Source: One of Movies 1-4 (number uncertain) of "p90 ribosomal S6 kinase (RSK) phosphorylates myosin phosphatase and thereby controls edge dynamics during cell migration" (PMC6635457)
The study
The authors ask how growth-factor signalling through ERK and its downstream kinase RSK reaches the myosin II contractile machinery in migrating mammalian cells. They focus on MYPT1, the targeting subunit of myosin phosphatase, and on its site Ser-507.

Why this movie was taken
It is one of a set comparing Cos7 cells (monkey kidney line) co-transfected with FLAG-PP1C (the phosphatase catalytic subunit), Emerald-LifeAct and one of: empty vector, normal HA-MYPT1, S507A (cannot be phosphorylated at this site) or S507D (mimics phosphorylation). The condition here is not known. The single grey channel is Emerald-LifeAct, which labels actin. One field, spinning-disk confocal, 60x oil objective, no added stimulus described. The methods give a frame every 5-10 s for 10 min; the exact interval for this 71-frame file and the scale are not given.

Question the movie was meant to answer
How do the cell edge and the actin behind it behave over time in this condition?

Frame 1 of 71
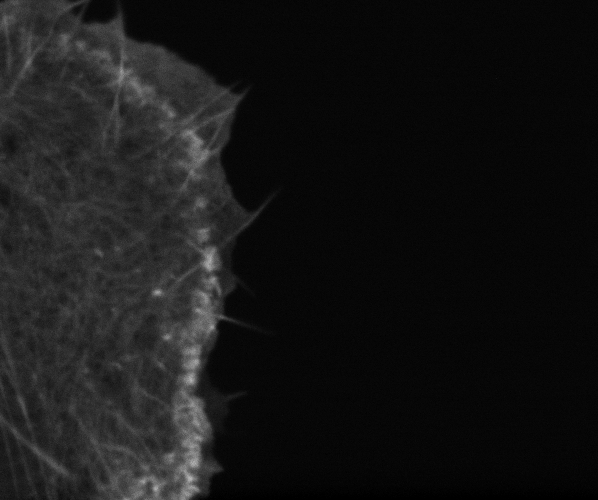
The edge of this Cos7 cell is set by a contest between actin polymerization, which pushes the membrane outward, and myosin II, which pulls the network behind it inward. Myosin II contracts when its regulatory light chain is phosphorylated. Myosin phosphatase, in which MYPT1 directs the catalytic subunit PP1C to myosin, removes that phosphate and relaxes the network. The experiment asks whether the state of Ser-507, a site linked to ERK-RSK signalling, shifts this balance. LifeAct reports only actin filaments, so myosin activity must be inferred, and the MYPT1 condition here is unknown.

At the start the cell is well spread, with an uneven margin. Along its upper shoulder it holds out a broad, thin sheet with weak, even LifeAct, while farther down only small veils extend beyond the dense actin. Filopodia, stiffened by parallel actin bundles, project from the edge, some rooted deep in the sheet, and the membrane curves inward between several of them. Behind the margin actin gathers in a clumpy, partly ribbed band, either folded ruffles or network compacted by retrograde flow; one frame cannot separate these. The interior is mostly fine meshwork with few thick bundles, suggesting modest stress-fibre tension here. Whether any stretch is advancing or retracting remains to be seen.

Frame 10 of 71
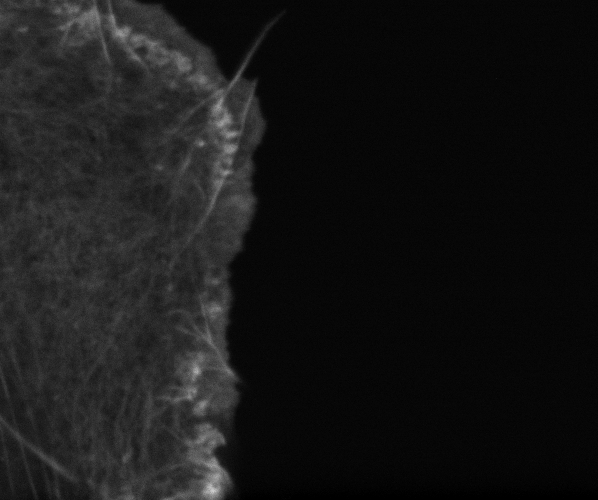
Over this interval polymerization gains on retraction, but in two phases. At first the lower veils shrink back until the margin lies almost against the dense actin, and the shoulder sheet narrows. From about frame 7 a new lamellipodium spreads along the side, filling the concave gaps between filopodia. Branched assembly, probably Arp2/3-driven, would explain its even LifeAct.

The filopodia are reorganized too. The middle one pivots toward the shoulder until its bundle lies nearly parallel to the edge and is embedded in the new sheet, and a lower one ends up along the margin. At the shoulder, converging bundles gather into one longer spike.

Around the shoulder the clumpy band has moved outward with the cell, whereas down the side it stays almost where it was and thins as the new sheet opens ahead of it. Behind it the fine meshwork creeps the opposite way, slowly inward, while a deep stress fibre barely moves. The band is therefore not simply carried rearward with the network. It is probably rebuilt at each new front, by ruffling or by compaction as the lamella advances. Inward flow with outward growth is the push-pull contest itself, but cannot identify the MYPT1 condition.

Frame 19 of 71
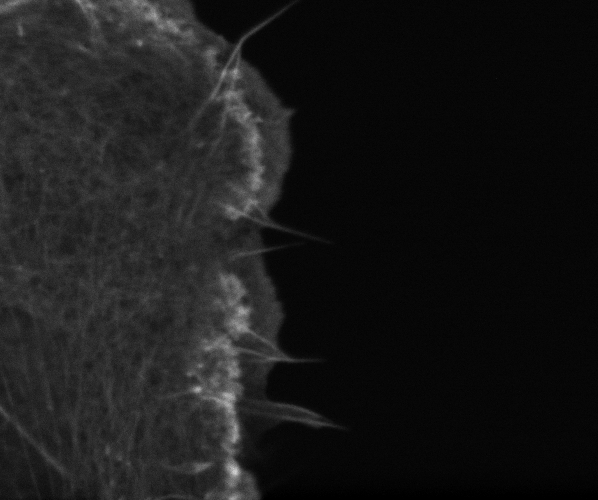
Protrusion continues to win, and the side margin gains ground in staggered lobes. The middle sheet widens first, through about frame 13, with almost no bright actin behind it. Clumps then appear at its rear and by frame 19 join into a nearly continuous band, while the upper band moves outward with its own advancing lobe. This strengthens the view that the band is rebuilt behind each new front, probably as the sheet slows and its network compacts or folds.

Bundles are also being sorted into filopodia. A pointed veil below the upper lobe pulls back around frames 13-15, leaving its bundle as a spike. Lower down, two ribs rooted in the clumps converge until they share a tip, and the former embedded bundle joins the shoulder spike, which now bends. Such zippering probably reflects cross-linking of neighbouring bundles. The lowest filopodium outlasts part of its faint veil.

Behind the band the fine meshwork keeps flowing slowly inward, a retrograde flow that myosin II commonly helps drive in other cells. It weakens deeper in the cell, where the stress fibre hardly moves. The flow shows the network is being pulled or pushed rearward, but not by how much force, so the MYPT1 condition stays unresolved.

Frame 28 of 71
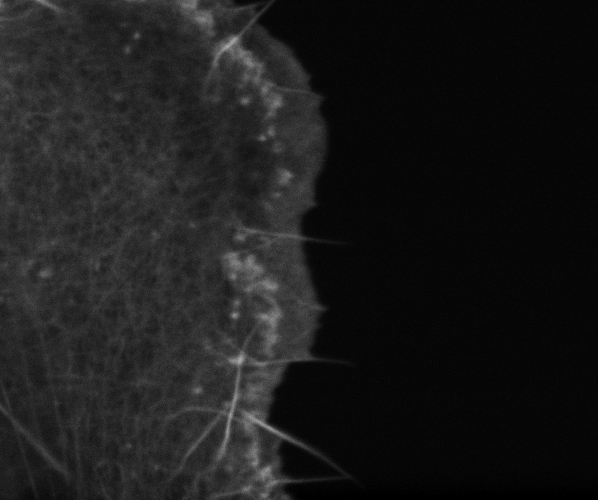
The lobes pause, then surge. Through about frame 23 the upper and middle edges stall or slip back slightly while the actin band thickens, becomes ribbed and spreads almost to the margin; the bottom lobe advances meanwhile. From frame 25 both stalled lobes push out as wide sheets, merge and fill the concave gap between them. The upper band breaks into scattered puncta and the middle one becomes patchier, leaving a dim zone behind the upper lobe. This supports band growth with slowing, and suggests disassembly or unfolding accompanies renewed assembly; freed actin may feed the new sheet. The two lobes surge within a frame or two of each other, and for the middle margin this is the second surge, about 15 frames after its first.

Bundles keep coalescing: the lowest paired ribs zip into one bright filopodium as their veil withdraws, and it then swings down the margin. A strong straight bundle appears around frames 25-27, linking the bases of two filopodia. It could be a fibre under tension or a filopodium folded over the top surface.

The meshwork behind the band still flows inward, now fastest behind the lower margin, while the deep stress fibre remains in place. Protrusion therefore surges against a continuing rearward flow, not because that flow stops.

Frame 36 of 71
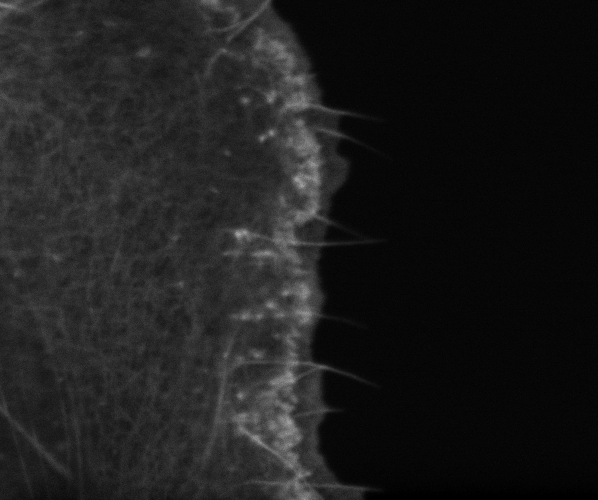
The protrusive surge spends itself, and the dense actin band catches up with the edge. The lower margin advances fastest to about frame 31, then slows as its band thickens. The upper sheet reaches farthest around frames 31-32; its flanks then retract, leaving a small bulge and two exposed filopodia, while a ribbed band replaces its scattered puncta. This again fits network compaction or folding as protrusion slows.

The band is assembled farther forward rather than shifted whole: several upper puncta and the root of the middle filopodium stay put while the edge passes outward and the fine meshwork flows inward around them. Holding still in a moving network means they are probably anchored to the substrate. Rows of puncta now line some filopodial roots. In spreading fibroblasts, adhesions along filopodial shafts grow when an advancing lamellipodium overruns them (PMC4167701), so these rows may be such adhesions. The advancing sheet engulfs the formerly long lower filopodium.

The straight linking bundle drifts inward, somewhat faster than the meshwork, and fades as the front leaves it behind. That resembles a transverse arc, which myosin II typically pulls inward elsewhere, though a folded filopodium sinking out of focus remains possible. The deep stress fibre persists.

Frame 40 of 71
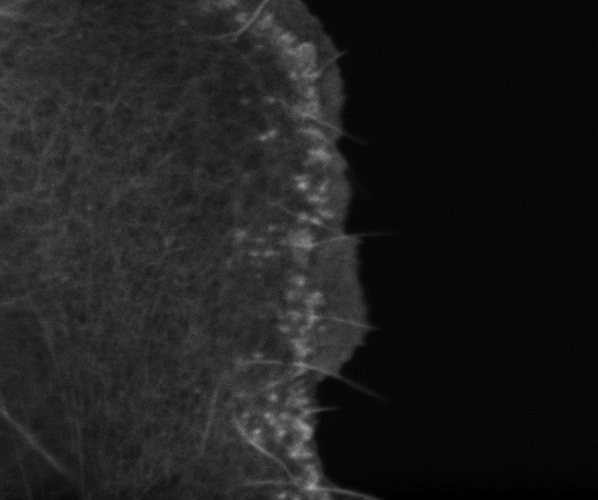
Protrusion restarts in the middle of the side margin while the lower margin gives a little ground, so the push-pull contest is being settled locally. From frame 37 one smooth lamellipodium grows steadily, mostly between the middle filopodium and the curved one below it, and ends sharply near the latter. The actin band behind it barely moves and loosens into puncta, leaving a widening dim sheet. This again suggests fresh assembly at the front, with compaction lagging.

The upper edge takes longer: its bulge is absorbed around frame 38 as dense actin nearly reaches the margin, then a new sheet spreads and covers much of the lower exposed filopodium. The shoulder advances too and sprouts a short spike. Below, the veil narrows until the band lies almost at the edge.

The middle filopodium's deep root and the punctate row below it fade in place, consistent with anchored sites disassembling, while its shaft now seems rooted farther forward. The linking bundle shortens and dims, probably dismantling, whereas the deep stress fibre persists.

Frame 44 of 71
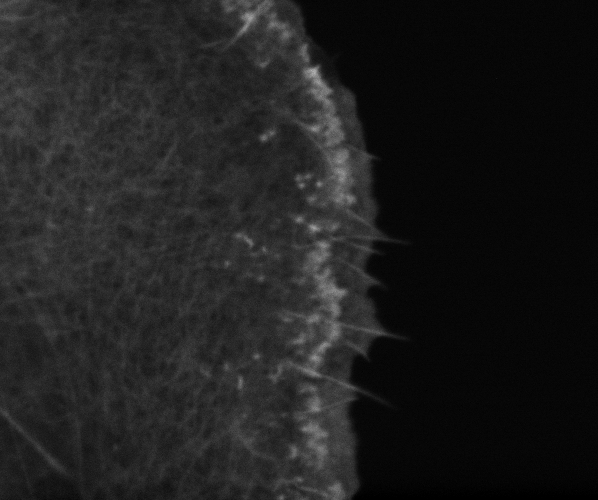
The push-pull balance flips along the side: the lower margin, losing ground earlier, now surges, while the middle sheet slows. From frame 42 a broad lamellipodium fills the lower concavity and swallows most of the short filopodium. Behind it the field of clumps thins in place and the curved bundle fades, fitting disassembly of older actin as assembly shifts forward.

The middle lobe gains ground until about frame 42, then its edge becomes scalloped between filopodia. Its loose clumps join into a dense band farther out, again consistent with compaction or folding as protrusion slows. Membrane sagging between stiff bundles would explain the scallops. The upper side edge also advances, with its band re-forming close behind; a few puncta stay behind, and an embedded filopodial bundle bends along the band.

The shoulder above it does the opposite. From frame 42 a patch of its sheet, bounded below by the short spike's bundle, turns dim and blurred, and the edge draws back as the dense actin brightens. The patch is probably lifting off the substrate.

The linking bundle disappears, supporting dismantling. Short, curved actin structures appear inside the cell at frame 44, perhaps filopodial remnants or membrane-associated actin. The deep stress fibre persists.

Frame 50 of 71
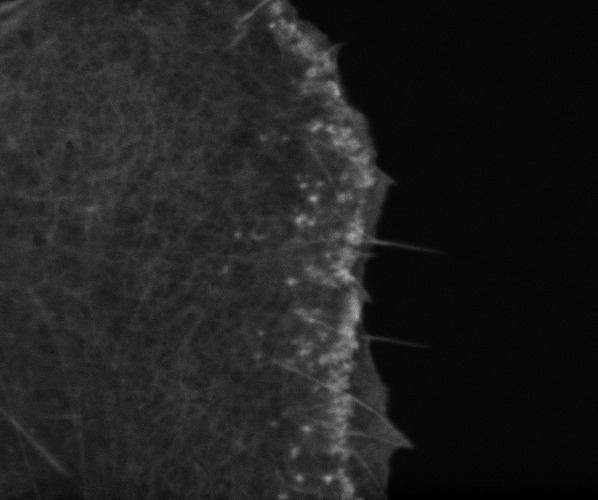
The lower margin now does most of the protruding, while the middle edge stalls and slips back slightly. A new lobe bulges above the lower filopodium from about frame 46, bends a short neighbouring bundle along its rim, then merges with the sheet below. This spread engulfs most of the lower filopodium. Its root stays in place while its outer shaft curves and its tip swings down the margin, where a second bundle meets it at a pointed tip. Lateral spreading of the sheet probably bends it, with cross-linking favouring convergence.

In the middle, the dense band moves out almost to the edge as the scalloped membrane recedes, exposing two long filopodia. This again fits network compaction or folding once protrusion slows. The upper side margin advances modestly, and a veil fills in below its spike.

The shoulder first collapses, its edge drawing back to a bright, compact ridge by frames 46-47 beside a dim, blurred flap. From frame 48 a fresh sheet spreads from that ridge. A lifted sheet falling back and being replaced would look like this, which favours folding there.

Several puncta hold position as the band re-forms ahead, strengthening the case for anchored actin, perhaps at adhesions. The short curved structures vanish or shrink to puncta by about frame 47, so they were transient. The deep stress fibre persists.

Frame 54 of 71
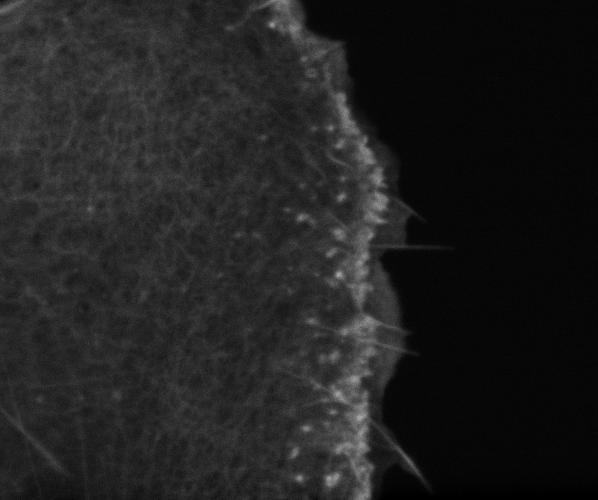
The advantage returns to the middle and upper margin while the lower sheet stalls. From frame 51 the small pointed veil above the middle filopodium grows into a lamellipodium that covers the filopodium's base. Just below, the receded middle edge starts outward and by frames 53-54 forms one smooth lobe. Its band barely advances and pinches to a narrow wedge beside a filopodial base, fitting assembly at the front outrunning compaction. The shoulder spreads last, around frames 53-54, as its clumps thin to a few puncta.

Along the lower margin the sheet edge holds or slips slightly while dense actin moves out and narrows the clear zone, again linking band growth to stalled protrusion.

A tiny spike lengthens and shifts toward the next filopodium as the middle lobe spreads. Lower down, the two bundles that met at a tip become one longer, exposed filopodium, supporting zippering, probably by cross-linkers.

Many inner puncta stay put, as anchored actin would, though some fade. The meshwork around them goes on flowing inward at about its earlier pace, so the change of fortune along the edge comes without an obvious change in the flow behind it. The deep stress fibre persists.

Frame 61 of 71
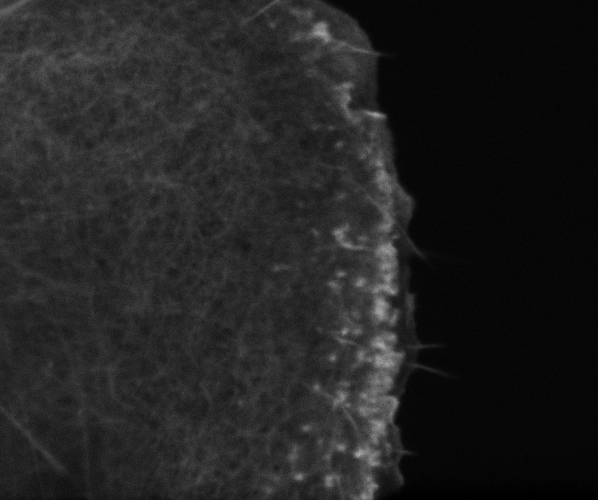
The middle lobe completes another cycle of protrusion then consolidation, while the shoulder runs through a new protrusion. The middle lamellipodium widens until about frame 57, with its band pinched or lagging. By frames 59-61 ribbed actin has moved out to fill most of the sheet, leaving only a thin rim. One strip of that rim brightens beyond a dim gap, so the stalled edge may be lifting into a ruffle, which favours folding over compaction there.

The upper side edge first slips back, dense actin reaching the margin by frame 57, then regains ground. The shoulder's spread, just begun at frame 54, travels down it: the top advances throughout, the part beside the side margin only from about frame 57. They form one broad, smooth sheet around a filopodium, its lower boundary marked by a short bright bundle or fold at frame 61. By then the top has stopped, and with the middle stalled too the margin as a whole gains almost no ground.

The lower filopodium swings against the margin and is gone by frame 59. The straight middle one fades from frame 57, through disassembly or loss of focus. The middle lobe's pair travel outward with the sheet while inner puncta hold position, as anchored actin would. The deep stress fibre persists.

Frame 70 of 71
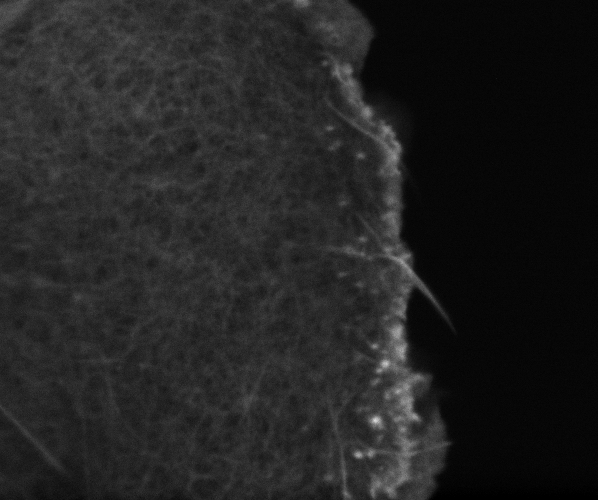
Protrusion and retraction come to a standstill across the visible margin, until assembly restarts at both ends. From about frame 61 to 65 the cell gains no net ground here: the shoulder withdraws, the middle stalls or slips, and only scattered stretches advance. The shoulder's top turns outward again around frame 65, while its lower part is still retreating and reaches its dense actin by frame 67. The pointed veil beside it blurs before disappearing, as does a small lobe below the middle filopodia around frame 65. Both probably lift off the substrate and fold back as ruffles, so part of the dense band may be folded sheet. By frame 69 new lamellipodia are spreading from the shoulder and the lower margin, the lower one with a bright upper corner, perhaps also a fold.

Two diverging middle filopodia zip into one thick, deep-rooted spike that swings down the margin, again suggesting cross-linking. The shoulder's boundary bundle ends up lying along the retracted edge. Lower down a curved inner bundle lengthens and drifts inward. Many inner puncta fade, while a few persist or brighten, so anchorage is probably being turned over selectively. The meshwork keeps flowing inward and the deep stress fibre persists, so the pause comes without a visible contraction of the interior; the MYPT1 condition is unresolved.

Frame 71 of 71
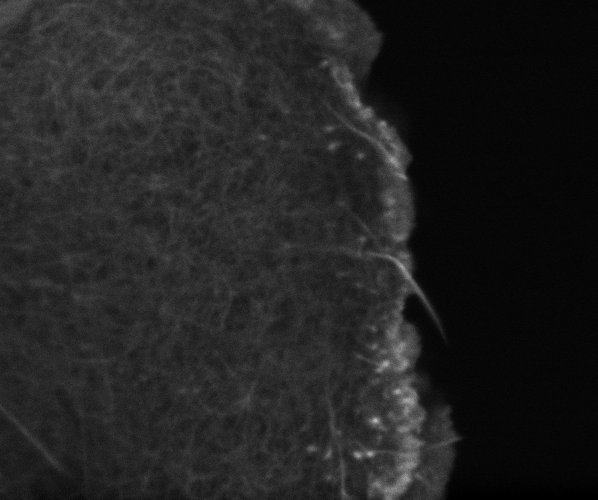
Assembly now restarts along the stalled middle margin as well, so protrusion is under way at several separate sites when the movie ends. Above the thick spike the edge moves outward and a smooth rim of even LifeAct opens ahead of clumps that barely move. Below it a small rounded lobe bulges out, while the notch beside the spike stays put. The sheets at the shoulder and lower margin keep advancing, consistent with branched assembly, and the lower filopodium's tip moves out with its sheet.

The lower sheet's bright corner dims to a blurred remnant as dense actin moves outward beside it, so a fold may be settling or going out of focus. The spike swings further down and its root looks smoother, with fewer puncta. The upper boundary bundle reaches farther along the advancing edge.

The deep stress fibre persists, somewhat fainter than at the start. Across the movie each stretch of margin alternates between protrusion and consolidation, neighbouring stretches often following one another, while the meshwork behind flows steadily inward. One cell without a myosin label cannot reveal its MYPT1 condition.

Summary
Actin polymerization pushes this Cos7 cell's margin outward, while myosin II, restrained by MYPT1-PP1C phosphatase, is expected to pull the network inward. LifeAct shows only the actin side. Over 71 frames (about 6-12 min at the stated 5-10 s interval), the cell advanced its side margin by roughly a third of the field. Meanwhile the fine meshwork behind flowed inward at about a quarter of that pace, and a deep stress fibre hardly moved though it faded. This is spreading against retrograde flow, not whole-field drift.

The advance came in cycles. In the middle of the margin the strongest surges fell near frames 12, 26, 38 and 54, so 11-16 frames (about 1-2.7 min) apart. Neighbouring stretches often surged together or a few frames later: the surge near frame 38 reached the upper margin around 40-42 and the lower around 43. The shoulder retracted and restarted twice, turning near frames 47 and 65-67. The whole visible margin gained no ground from about frame 61 to 65, then protrusion restarted at several sites. The dense, ribbed actin band moved forward more steadily than the edge: sheets ran ahead of it, stalled and slipped back as it caught up. Filopodia swung, merged or were engulfed.

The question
The movie answers the descriptive question clearly for this cell: the margin protrudes persistently overall, through repeated surges and stalls. Frames 1, 28, 44, 54 and 71 show the net advance. Frames 19-28 and 54-61 show the clear zone ahead of the band widening and narrowing as sheets advance or stall, and frames 42-47 and 61-67 show shoulder retraction. The interior stays a fine meshwork with few thick bundles and no abrupt contraction. The steady inward flow fits some myosin pull, but assembly at the edge can also push a network rearward, so it does not measure tension.

The effect of Ser-507 is not answered. Three companion recordings of the set, also unlabelled, show cells that advance less over the same number of frames, one scarcely at all and with thick stress fibres. With one cell each, unknown conditions and no report of myosin phosphorylation or force, that difference cannot be assigned to MYPT1.

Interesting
First, the actin band is rebuilt behind each front (frames 19-36, 54-61). In spreading fibroblasts the edge extends by a similar cycle: the lamellipodium protrudes, new adhesions form, and the slow-flowing lamella advances to them (PMC2535565). The band here could be compacted network, folded ruffle or both; blurring sheets at the shoulder (frames 42-47, 63-66) favour some folding. I am confident of the rebuilding, less so of the mechanism. Z-stacks with a membrane marker would detect folds; speckle tracking, with and without blebbistatin, would test myosin-driven flow.

Second, many puncta hold position for tens of frames while the meshwork flows inward past them, then fade selectively (frames 22-71). This makes anchorage to the substrate likely. Some rows lie along filopodial roots, where adhesions form in other fibroblasts (PMC4167701). Their immobility is clear; their identity is a guess, and podosome-like or endocytic actin is possible. Co-imaging paxillin, cortactin and clathrin in TIRF would separate these options.

Third, filopodia converge into thicker, longer-rooted spikes and swing along the margin (frames 19-28, 50-54, 66-71). In melanoma cells, filopodia move sideways and merge, sometimes becoming myosin-bound arcs (PMC2910478). Cross-linking and sideways pushing by lamellipodia could explain it here. I am fairly confident of the convergence, though overlap in projection could mimic some mergers. Fascin depletion and Arp2/3 inhibition, imaged in 3D, would test the two parts.

